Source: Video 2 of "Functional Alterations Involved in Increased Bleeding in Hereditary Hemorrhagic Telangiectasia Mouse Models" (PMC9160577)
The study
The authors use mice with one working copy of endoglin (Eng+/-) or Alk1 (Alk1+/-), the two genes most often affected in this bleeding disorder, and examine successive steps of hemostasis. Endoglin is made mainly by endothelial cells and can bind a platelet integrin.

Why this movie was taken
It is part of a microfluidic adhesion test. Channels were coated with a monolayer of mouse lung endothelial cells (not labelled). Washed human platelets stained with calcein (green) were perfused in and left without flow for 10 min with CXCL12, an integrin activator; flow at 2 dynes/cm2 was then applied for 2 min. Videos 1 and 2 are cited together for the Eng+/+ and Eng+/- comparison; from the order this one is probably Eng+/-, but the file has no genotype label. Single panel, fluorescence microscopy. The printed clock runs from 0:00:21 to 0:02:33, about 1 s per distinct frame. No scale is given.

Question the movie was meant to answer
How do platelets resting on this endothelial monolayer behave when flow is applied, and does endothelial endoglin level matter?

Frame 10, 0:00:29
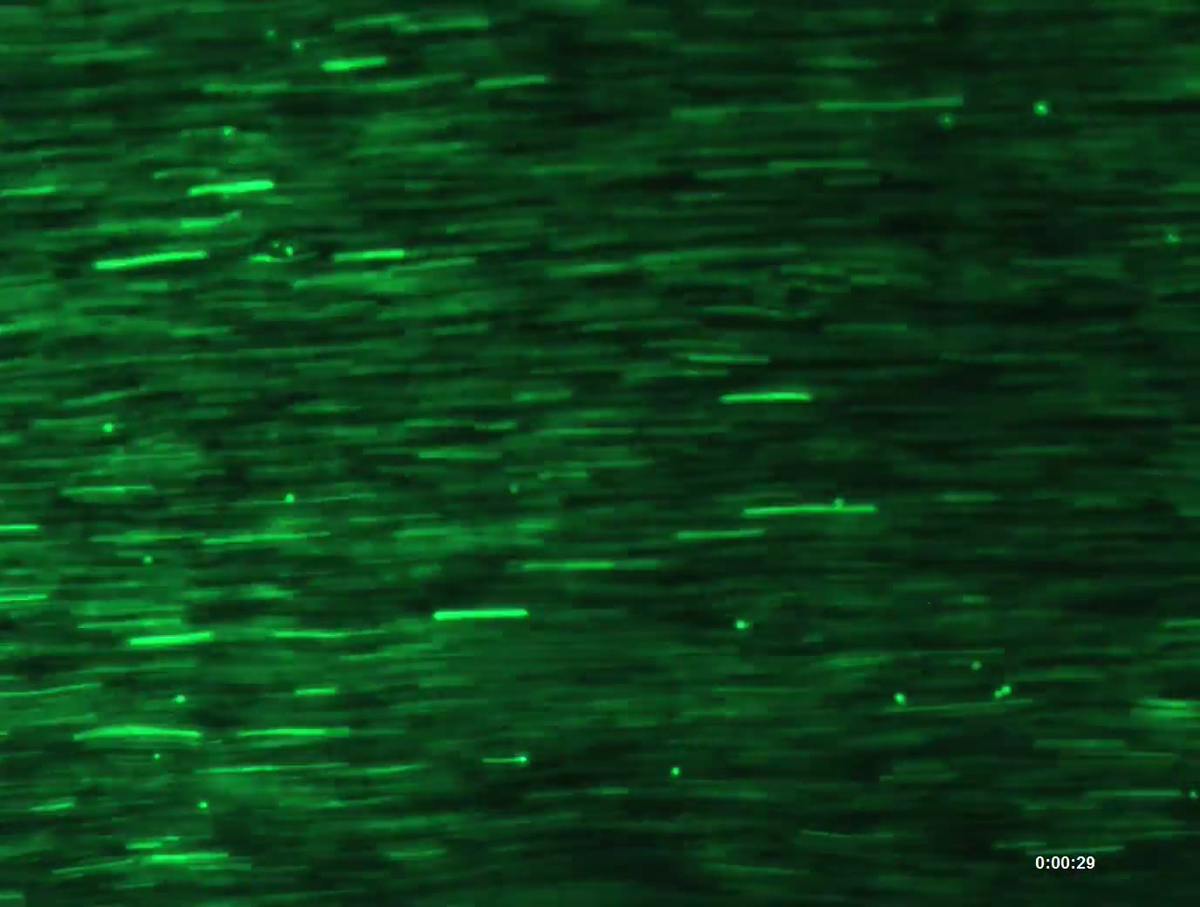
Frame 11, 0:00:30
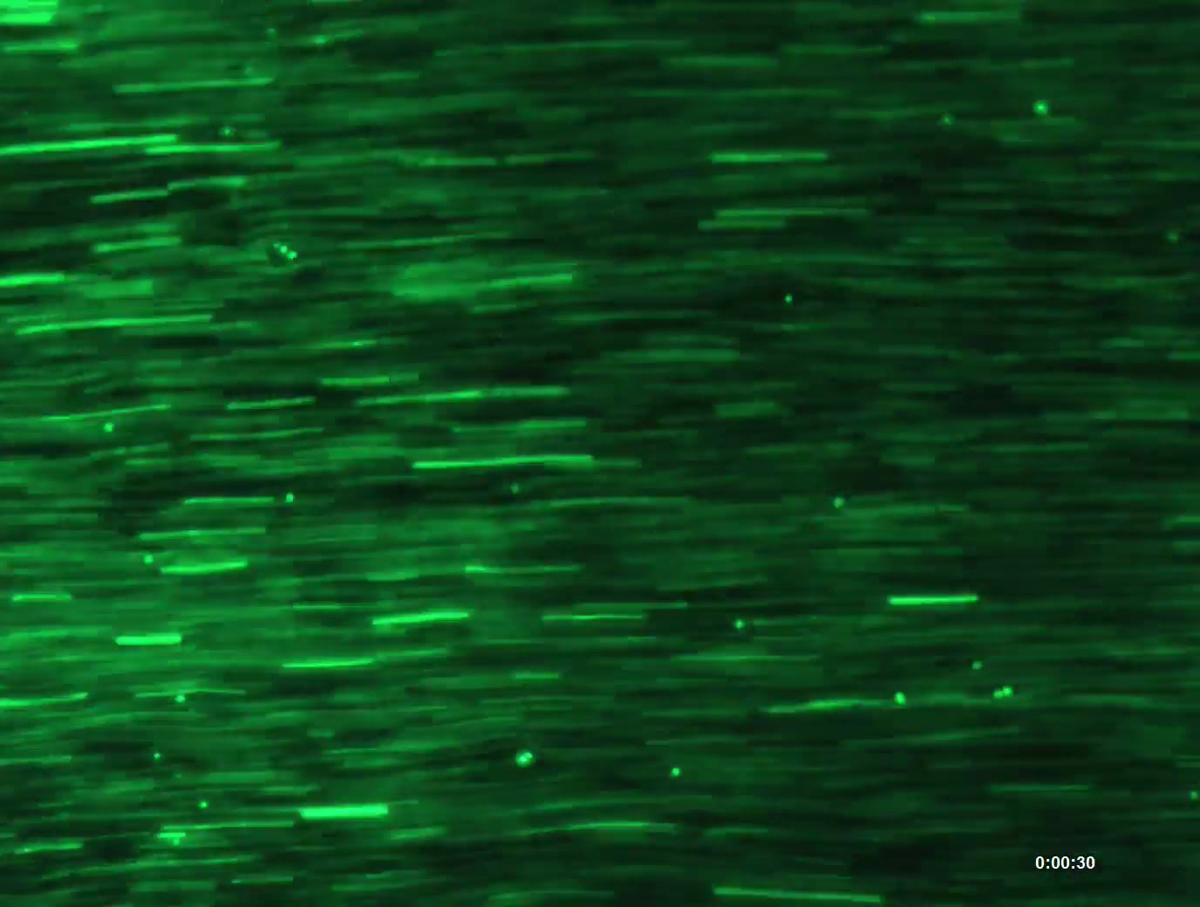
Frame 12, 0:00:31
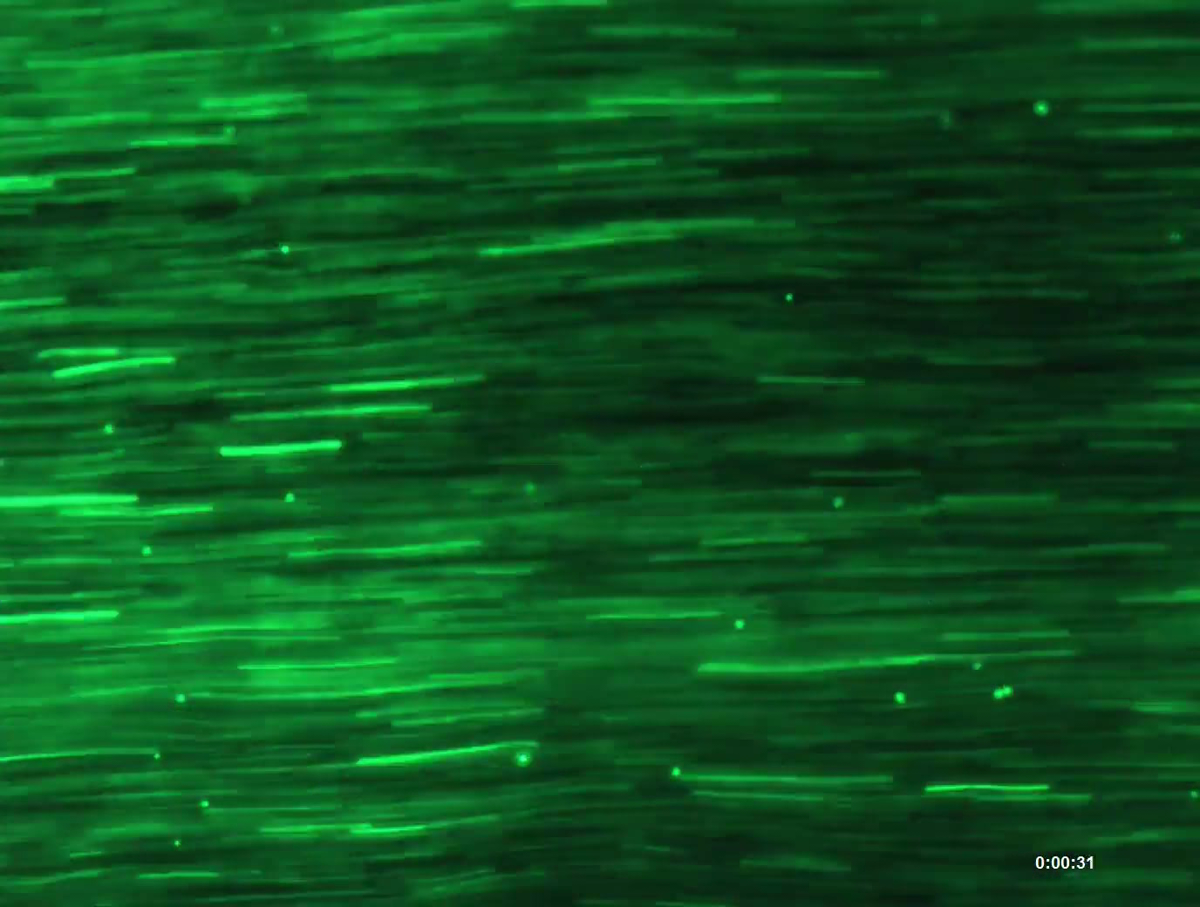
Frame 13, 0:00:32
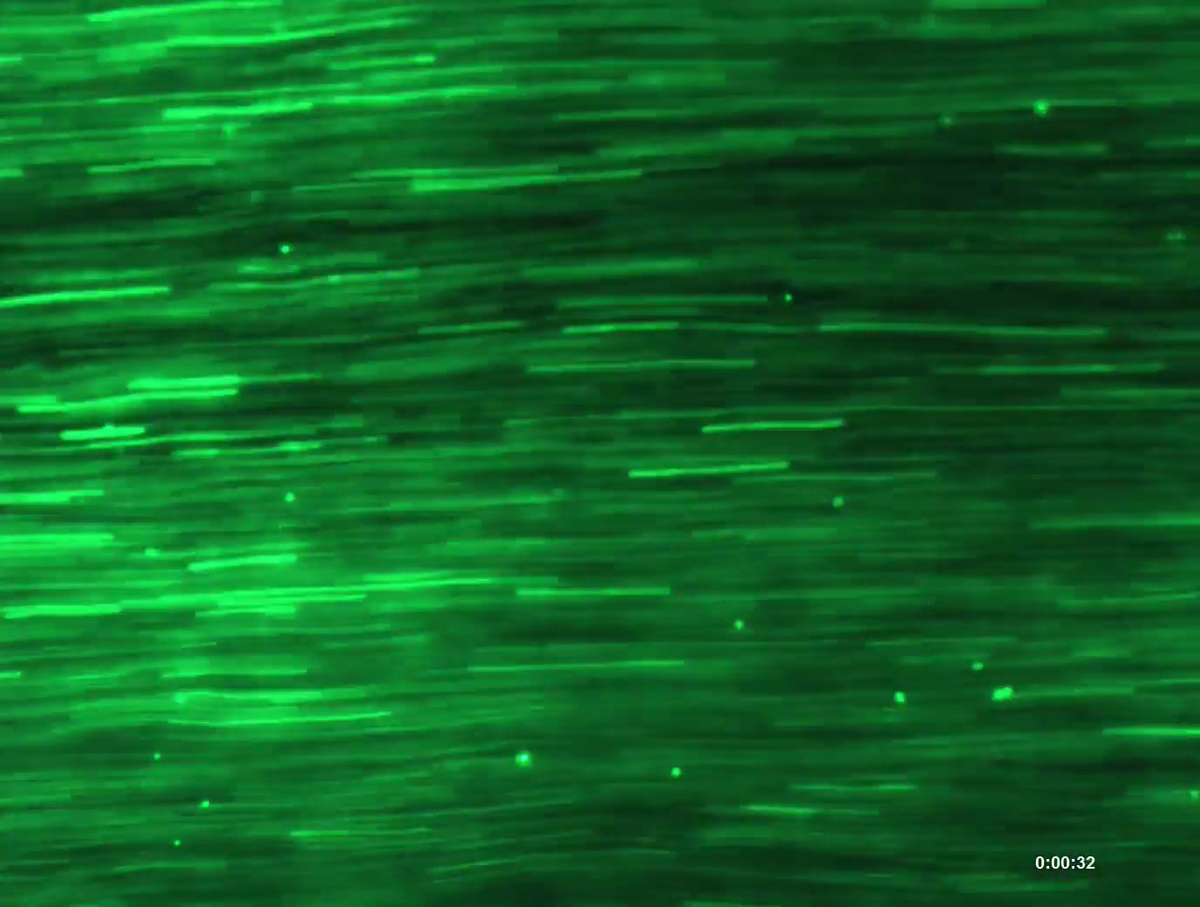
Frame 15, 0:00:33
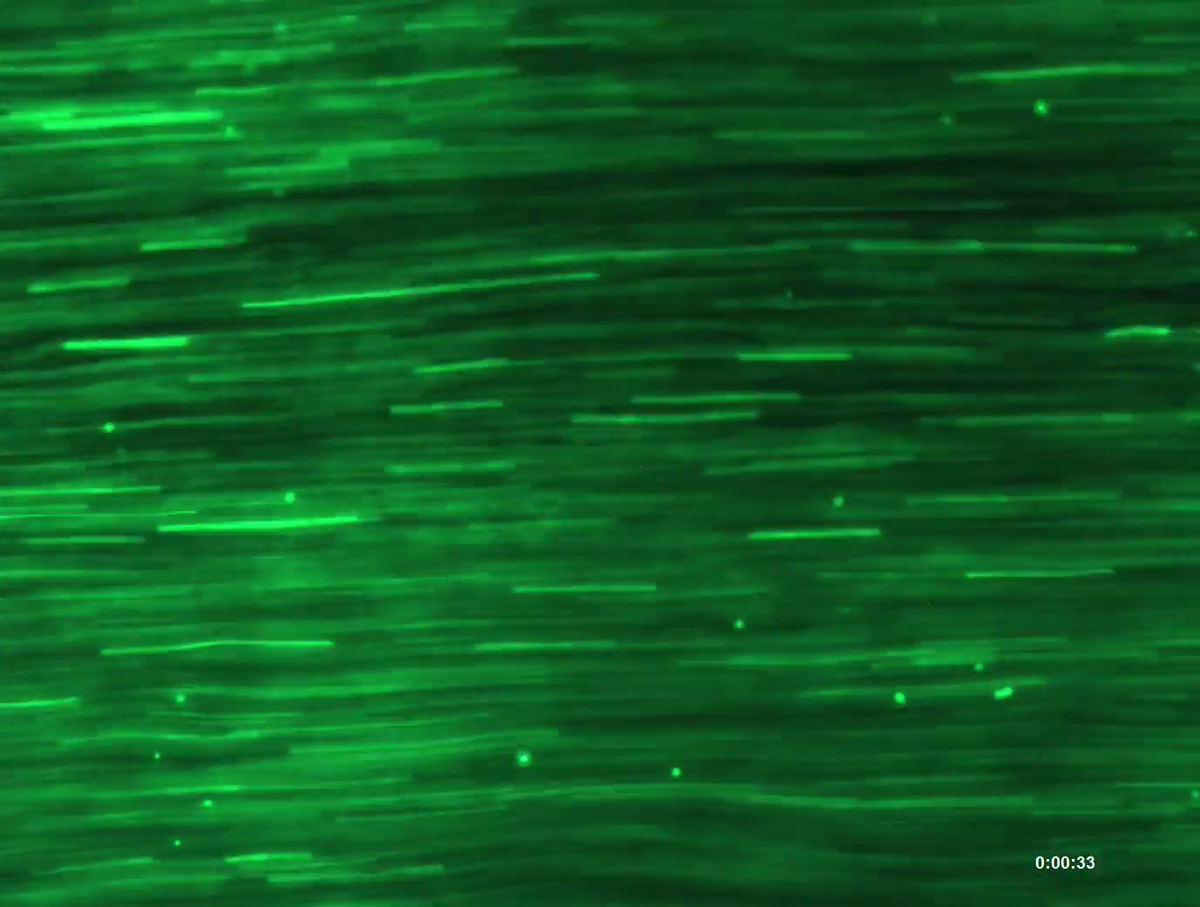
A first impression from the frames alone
One platelet moves away from a fixed partner by pauses, creep and jumps, yet never leaves. Seen: the downstream member appears beside a resident at 0:00:29. It then separates along the flow by about five widths: small jumps (largest near 0:01:14), smooth creep from about 0:01:20 to 0:01:33, a near stop, a jump of almost two widths near 0:01:56, another pause, and a small slip near 0:02:18. Its partner and most neighbours do not follow, so this is neither stage nor bulk drift. Inference: two processes may alternate, with a viscous-like extension (membrane tether or adhesive string) giving creep and bond rupture followed by re-arrest giving jumps. Known: platelets under flow can pull membrane tethers and can line up on endothelial VWF strings, although mouse VWF binds human GPIb poorly, which weakens the string idea here. The movie cannot show what links the platelet to the surface, or whether it is still linked to its partner.

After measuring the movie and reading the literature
Anchored platelet slips downstream in creeps and jumps
One platelet held on cultured vessel-lining cells moved about five of its own widths downstream in pauses, slow creep and sudden jumps without being lost, and one platelet in a companion movie, probably the normal control, did the same.

What holds the platelet was not tested and cannot be tested in these movies. What it does can be measured.

When flow starts, nearly all platelets on this endothelium are swept off and a dozen or so hold. One, sitting against a fixed neighbour from 0:00:29, moves. Two-spot sub-pixel fitting shows it at rest within 0.05 px, then steps of 1.8 and 4.5 px, creep at about 0.76 px per frame, a stop, an upstream drift under 2 px, a jump of about 15 px and a 3-px slip. The total is 39.7 px, or 5.1 spot widths; the neighbour shifts under 1.5 px. Fading is continuous and one frame catches a smeared spot, so it is almost certainly one platelet.

Two measurements urge care. Three onsets coincide with possible compression keyframes; I found no such periodicity and other tracks step at other frames, but timing is good only to a few frames. Around frame 109, five of eleven residents moved downstream 0.7-2.2 px, far less than the mover.

Flow is rightward at onset, so the platelet goes downstream; the figure's arrow points the other way.

The full sequence occurs in 1 of 14 long tracks here and 1 of 21 in Video 1, probably the normal-endoglin control. All three other movies hold some platelets that slip; of nine large movers inspected, six combine steps with creep or arrest and three only creep or pause. Since it appears in the presumed control, nothing ties it to reduced endoglin. Genotypes are inferred from file order and automatic counts were too error-prone to compare.

Adhesive translocation is the best explanation (about 0.75): attachments yield or break and the platelet is caught again. Tether extension is one version, supported only by analogy with neutrophil microjumps and imaged platelet tethers. Peeling or rolling fits as well. Movement of the endothelial cell could explain slow drift, not the jumps.

The passages and figures of the paper that show this experiment give remaining fluorescence, not trajectories. Stop/start platelet translocation is already known on VWF, and rolling before arrest on endothelium is stated in the group's earlier paper. What is left is one measured track, with one repeat, on endothelium at low shear: a new case of a known kind. The possible upstream pull-back appeared in two of four usable windows, was absent from this mover's other rests, and is not claimed.

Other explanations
1. Movement of the underlying endothelial cell: about 0.1 for creep and upstream drift, negligible for the jumps. For: K creeps about 2 px in frames 93-114 and C about 10 px over the movie. Against: the partner 20-48 px away moves under 1.5 px, and about 15 px within about 3 s is too abrupt.
2. VWF string sliding: about 0.05. No aligned string; mouse VWF binds human GPIb poorly (established knowledge). Human platelets may release human VWF; untested.
3. Successive different platelets: under 0.03.
4. Codec or duplicate frames as cause of the net motion: under 0.03; as cause of altered step timing: possible.
5. Stage, focus or bulk drift: excluded as the cause by static neighbours, with the small frame-109 shifts noted.
6. Flow surges: unlikely as the sole cause, since tracks step at different times. Against me: several Video 3 tracks step at frame 49 together, which may be a surge, stage knock or keyframe; I did not resolve it.

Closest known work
Nearest: PMC4503960 (opened, passages read): platelet translocation on VWF defined as stop/start motion as GPIb-VWF bonds form and break, with tracking. Same kind of motion; surface is immobilized human VWF at 1,500 per s, not endothelium at 2 dynes/cm2.
PMC5843676 (opened, passages read): same group and assay on human endothelium; counts platelets remaining, and states that platelets tether and roll, then arrest. No single-platelet trajectory in passages read.
PMC4928115 (opened, passages read): neutrophil tether break gives a microjump. Different cell and ligand; tethers seen.
PMC13385270 (opened, passages read): platelet integrin-rich tethers, including on endothelium in mice; detached pieces can contract or move against flow. Tethers imaged there, not here. Cites Dopheide 2002, which I did not open.
PMC5527092: not opened.
Left as new: only a measured creep-and-jump track for one platelet (plus one in Video 1) on intact endothelium at low shear.

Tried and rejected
- Keyframe artefact as the source of the jumps: not supported by periodicity tests, but three onsets on 12k+1 remain a caution.
- Upstream motion suggested by the S3 arrow: rejected by onset cross-correlation.
- Automatic census, tracks with net downstream motion over 8 px: 4 of 14 (main), 4 of 21 (Video 1), 18 of 134 (Video 3), 19 of 131 (Video 4); none beyond -8 px. The linker allowed 30 px downstream but only 6 px upstream per step, so the one-sidedness is partly built in, and it swapped identities: a paired 20-px jump in Video 3 at frame 125 was not real. No genotype comparison is drawn.
- First census script crashed and was rerun.
- Origin of the mover from a resident about 100 px upstream (frames 9-10) is suggested by one frame pair only.
- Earlier wording that the behaviour is general in the assay is withdrawn; the full sequence was counted in two tracks.

